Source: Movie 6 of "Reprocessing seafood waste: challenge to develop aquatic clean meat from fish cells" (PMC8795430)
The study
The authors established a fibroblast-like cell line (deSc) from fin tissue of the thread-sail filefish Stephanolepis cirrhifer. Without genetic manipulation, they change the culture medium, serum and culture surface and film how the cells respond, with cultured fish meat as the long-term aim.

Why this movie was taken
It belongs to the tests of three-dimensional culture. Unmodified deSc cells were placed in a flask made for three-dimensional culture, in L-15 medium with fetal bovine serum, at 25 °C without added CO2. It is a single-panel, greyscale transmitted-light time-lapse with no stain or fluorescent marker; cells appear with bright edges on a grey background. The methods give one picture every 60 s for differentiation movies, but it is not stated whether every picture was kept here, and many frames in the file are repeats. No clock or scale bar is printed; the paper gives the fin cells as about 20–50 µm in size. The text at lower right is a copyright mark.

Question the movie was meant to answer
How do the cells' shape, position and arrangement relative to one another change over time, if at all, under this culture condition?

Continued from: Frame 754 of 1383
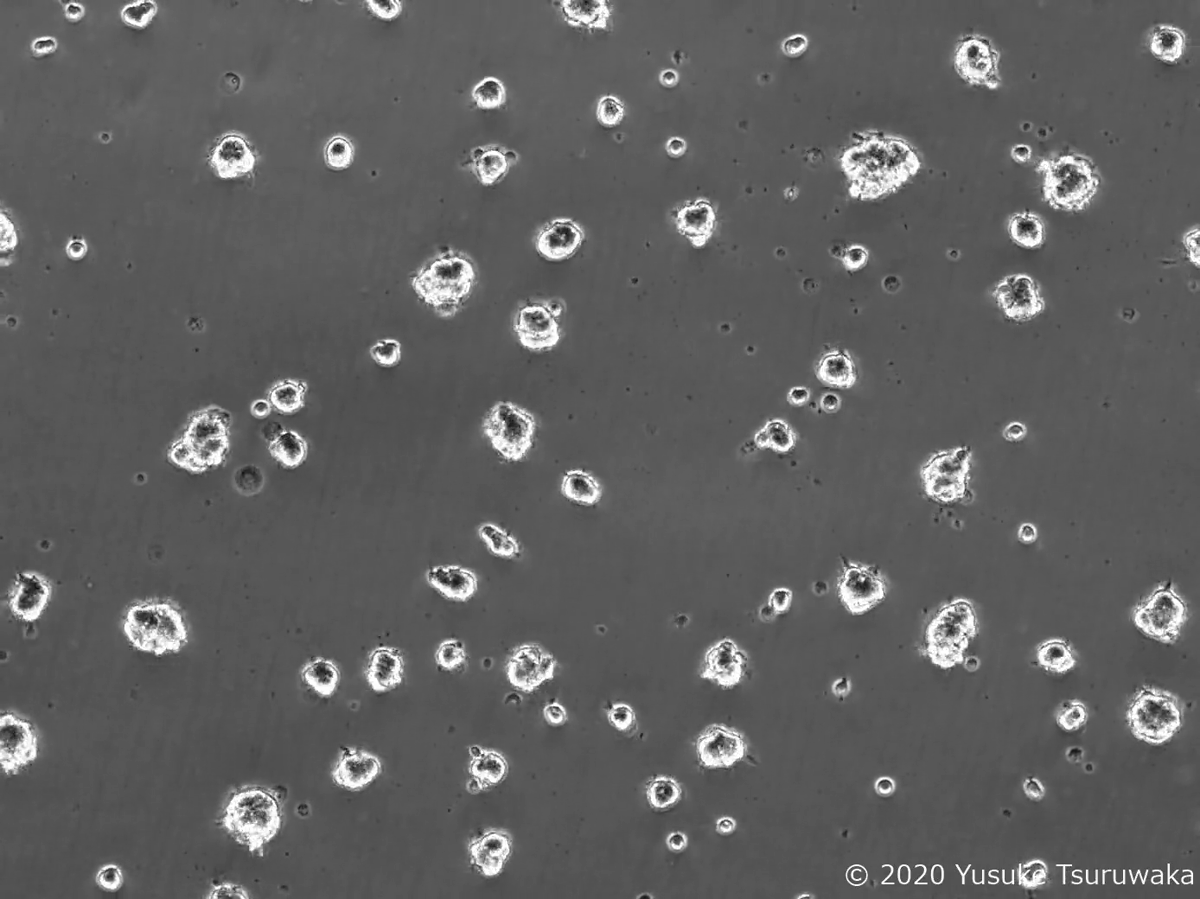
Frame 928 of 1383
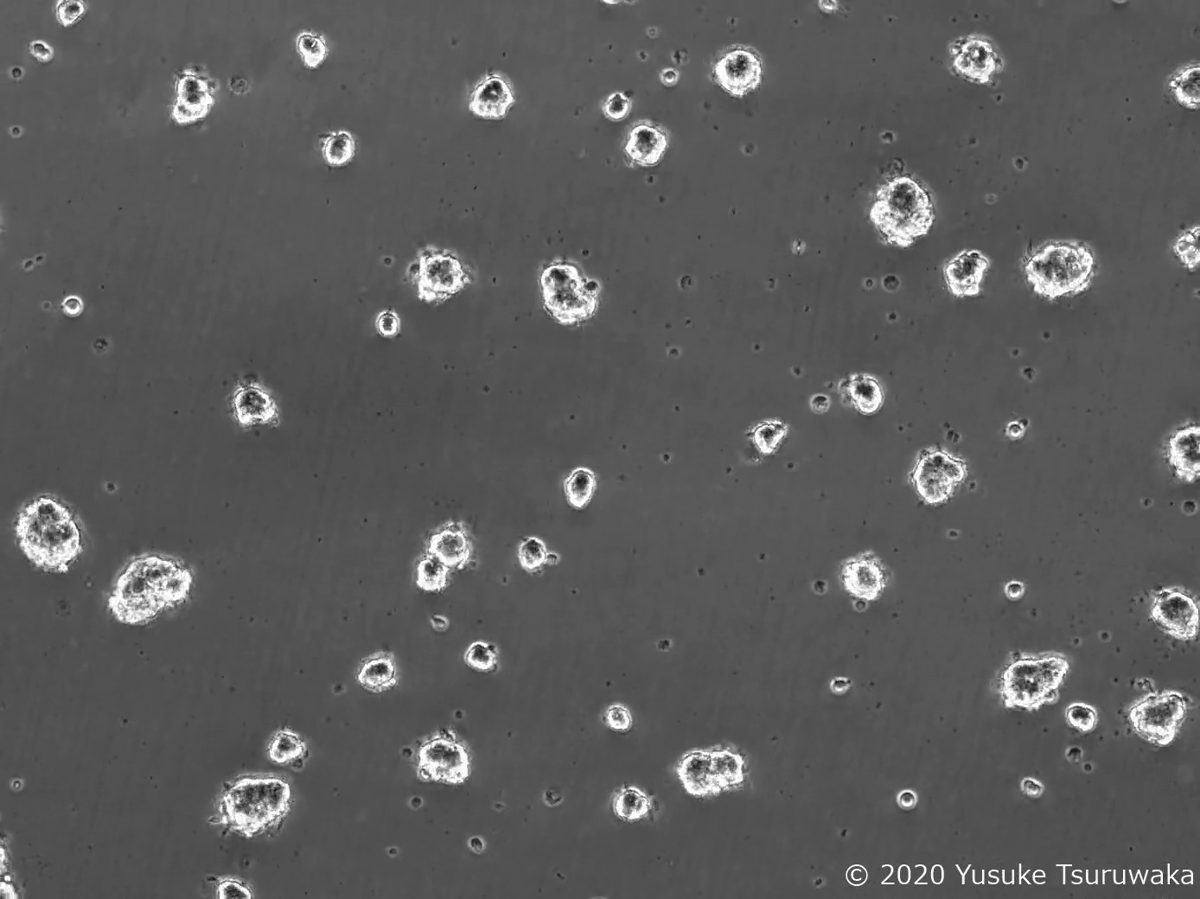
The deSc aggregates keep coarsening, and fusion is now common between bodies that are themselves products of earlier mergers. On the left, the large aggregate moved down while its lower neighbour turned back up. They met end to end late, and their neck widened until one oblong mass remained. In the centre, two medium clusters met midway, joined and became a notched oval; pairs at lower left and lower right joined late. At upper right, an aggregate captured a small cluster early and re-rounded. Widening necks imply cells still rearrange across contacts, so compaction has not locked these tissues solid. A central pair has just touched and remains bilobed.

The left aggregate also reached the lysed ghost early and carried it along, shifting it around its edge for most of the interval until, about when the two aggregates fused, it could no longer be made out. The ghost was therefore not firmly stuck to the flask, so its long stillness beside moving groups argues against strong flow there. Reversing paths beside nearly fixed singles and debris again favour active traction, although attachments remain unresolved. Some clusters crossed the field edge, so falling counts are not fusion alone. Spreading is still absent.

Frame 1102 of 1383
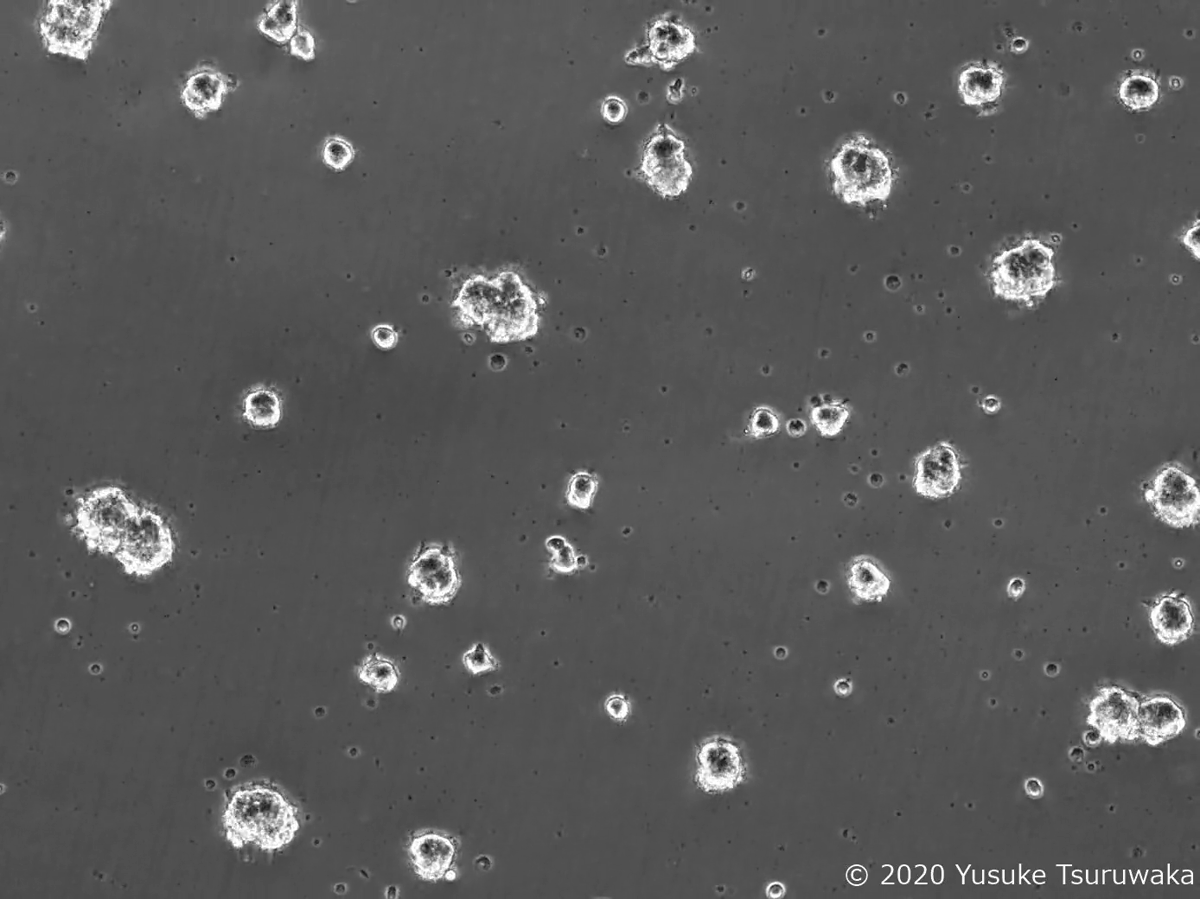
The deSc aggregates keep fusing, and the largest merger now relaxes visibly more slowly than small ones. On the left, the two big, already-fused bodies first rounded separately, then met midway through the interval. Their joined pair turned as a unit while its neck widened, yet it remains two-lobed. By contrast, the small central pair became one rounded cluster early. This fits a viscous, tension-driven tissue, where a bigger drop takes longer to round, although older aggregates may also be stiffening through tighter junctions or matrix.

In the centre, the notched oval rounded, moved up to meet a descending cluster, fused with it, and the product travelled down into a third, making a large lobed mass. The lower-left aggregate absorbed clusters from above and then below, and re-rounded.

A new kind of motion appears. Several round singles and smaller loose bodies drift the same way, left and downward, by roughly four to six cell diameters in the clearest cases, while other singles and most dark bodies stay fixed. A weak current probably carries whatever is least attached. The large aggregates do not share this drift but turn and cross in different directions, so traction remains likely for them. Two large lower-right aggregates have just touched.

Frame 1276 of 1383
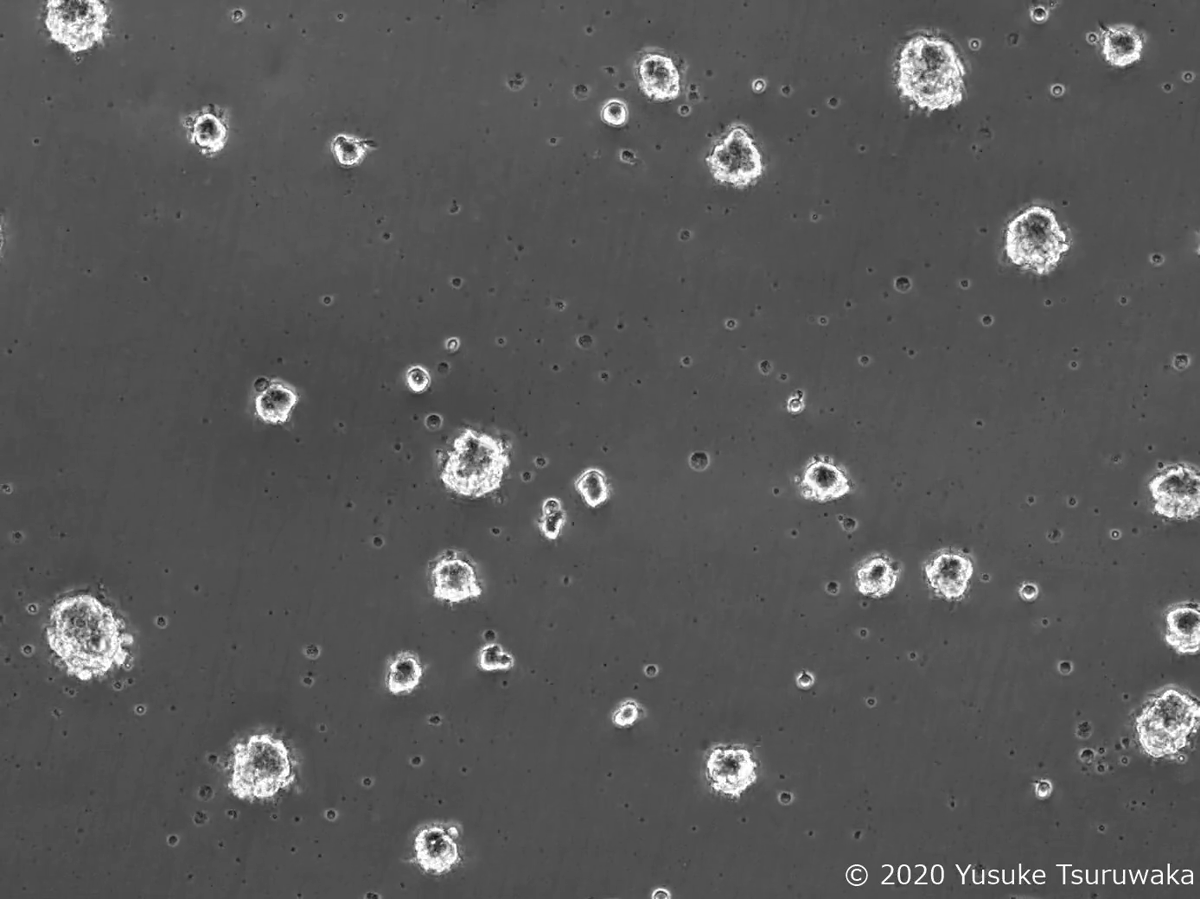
The deSc aggregates keep fusing, and the large left-hand pair finally rounds: it turns, passes through an oblong stage and ends only slightly oval, about 1.2 times longer than wide. Even these big, repeatedly fused bodies can therefore still rearrange. At upper right, two separate aggregates met and rounded in less than half the time. Their product is only about a tenth smaller in radius, and a liquid-drop model makes fusion time proportional to radius [PMC7387529], so size alone cannot explain the difference. The lower-right pair, no bigger than the upper-right one, also stayed two-lobed for longer. Cohesion, age or matrix probably differ between aggregates. A tiny central group, perhaps only a few cells, rotated repeatedly yet stayed elongated.

Right of centre, two small clusters joined and shortened, but just below, one aggregate drew up beside another and they stayed separate. Near them, an intact-looking single drifted left by about eight cell diameters, and smaller, dimmer round bodies elsewhere drifted the same way. Other singles stayed fixed, and aggregates showed no shared leftward motion. A weak current thus moves loose bodies but does not account for how aggregates travel.

At upper left, a small cluster extends a pointed process that switches side within a few pictures; flat spreading remains absent. Bright, round protrusions on the large left aggregate could be loosely held cells or blebs.

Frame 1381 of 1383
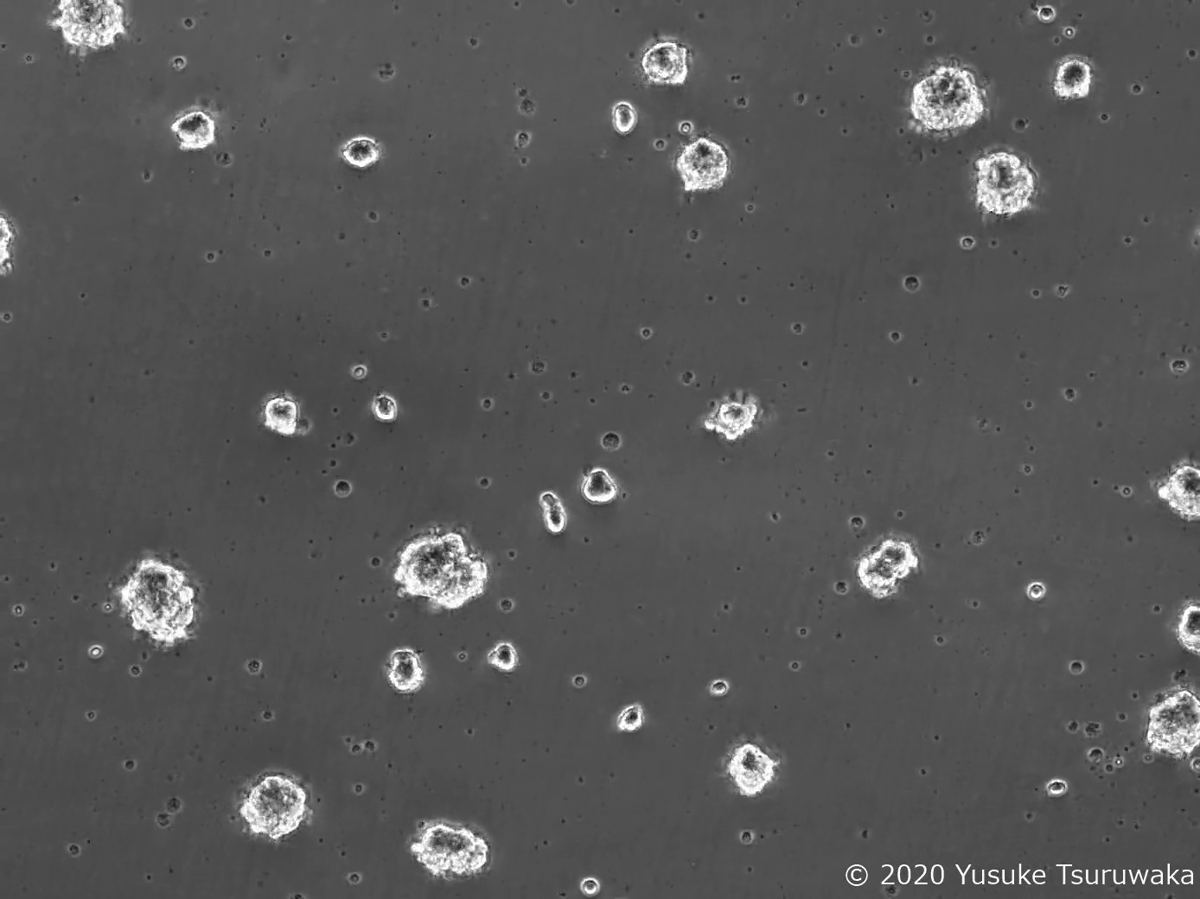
The deSc aggregates are still fusing at the end of the film. The large central aggregate moved down onto a smaller cluster, and their joined body turned and became a broad, notched oval. Right of centre, the two neighbours that had stayed separate finally touched and joined end to end. They have since shortened but are still two-lobed, so lack of contact, rather than inability to fuse, had probably kept them apart. At the bottom, an incoming cluster fused late and remains oblong. The two large upper-right aggregates drew closer without touching.

The drifting single right of centre was finally caught: it moved left by about four more cell diameters, met the edge of a small cluster and was taken in. This is a second route to capture, in which a loose cell is brought to a group. The cluster and a dark, inert-looking body nearby drifted left by similar distances, so a local current probably carries small clusters too. A second single and smaller loose bodies also drift left, while other singles stay put. I should therefore limit my case for traction to the larger aggregates, whose paths do not follow this drift.

The tiny central group turned again and stayed elongated. Flat spreading never appears, so under this condition the unmodified cells end as rounded, still-fusible multicellular aggregates plus some uncaptured singles; differentiation cannot be judged without markers.

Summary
The deSc cells behave as a cohesive population on a surface where they scarcely spread: adhesion captures cells that meet, and tension, probably cortical actomyosin, rounds the groups. At frame 1, most cells were refractile spheres, single or in small groups. By frame 49 they had joined into chains and branched clusters. By frame 106 these were shortening and folding, some weak links broke, and thin processes had begun to grow and retract on some cells. Through frame 280, clusters packed tighter and neighbours merged; by frame 367 some pale, granular cells were shed. From frame 466 to the end, whole aggregates moved and fused repeatedly, so separate bright bodies fell from roughly 180 near frame 280 to about 45, and cell-covered area fell from about 40% to 6% over the film. After about frame 928, loose singles and small bodies also drifted together, mostly leftward, and one was carried into a cluster. Real times are uncertain. Pictures three file frames apart always differ; if each is one 60 s exposure, the film spans about 7.7 h, but this is unconfirmed.

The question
The movie answers clearly for shape and arrangement, partly for position. Individual cells stay rounded, with thin processes but no flat spreading or spindle forms (frames 1, 280, 1381). The same cell line spreads into spindles in the paper's proliferation movie (Movie 1), so rounding here probably reflects the culture condition. Arrangement changes from dispersed cells to chains (frame 49), compacting clusters (frames 106–280), then larger aggregates made by serial fusion (frames 580–1381). Groups travel several cell diameters, sometimes in opposing directions (frames 466, 754, 928), while most singles barely move until loose ones begin to drift late. Traffic across the field edge means falling counts are not fusion alone. The movie cannot show adhesion molecules, viability inside aggregates or differentiation.

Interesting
First, rounding after fusion varied more than size predicts. A small pair took about 55 file frames to become nearly round, an upper-right pair about 85 and the largest left pair about 200, although their radii differ only about 1.4-fold; another pair, no larger than the upper-right one, was also slow. A liquid-drop model makes the time proportional to radius, and slow matrix remodelling can delay fusion [PMC7387529]. I am moderately confident that aggregates differ in cohesion or stiffness, but only a few pairs were measured. Follow many pairs by size and age, with blebbistatin or calcium chelation.

Second, two kinds of motion coexist. From about frame 180 to 930, medium and large aggregates moved several times further than singles; later, loose bodies shared a drift the aggregates did not follow. Traction for aggregates plus a weak current for loose bodies is my moderate-confidence reading. In mouse fibroblasts on low-adhesion plates, slower motility went with poorer aggregation [PMC7787963]. Track added beads, inhibit actin, and image contact with the flask.

Third, small dark bodies between cells became about three times denser from frame 280 to frame 1303. They could be fragments shed by dying cells, vesicles or settling debris. I am confident they accumulate, but not of their origin. Annexin V and a membrane-impermeant DNA dye, with a cell-free medium control, would separate these; sections would show whether aggregate cores are dying.

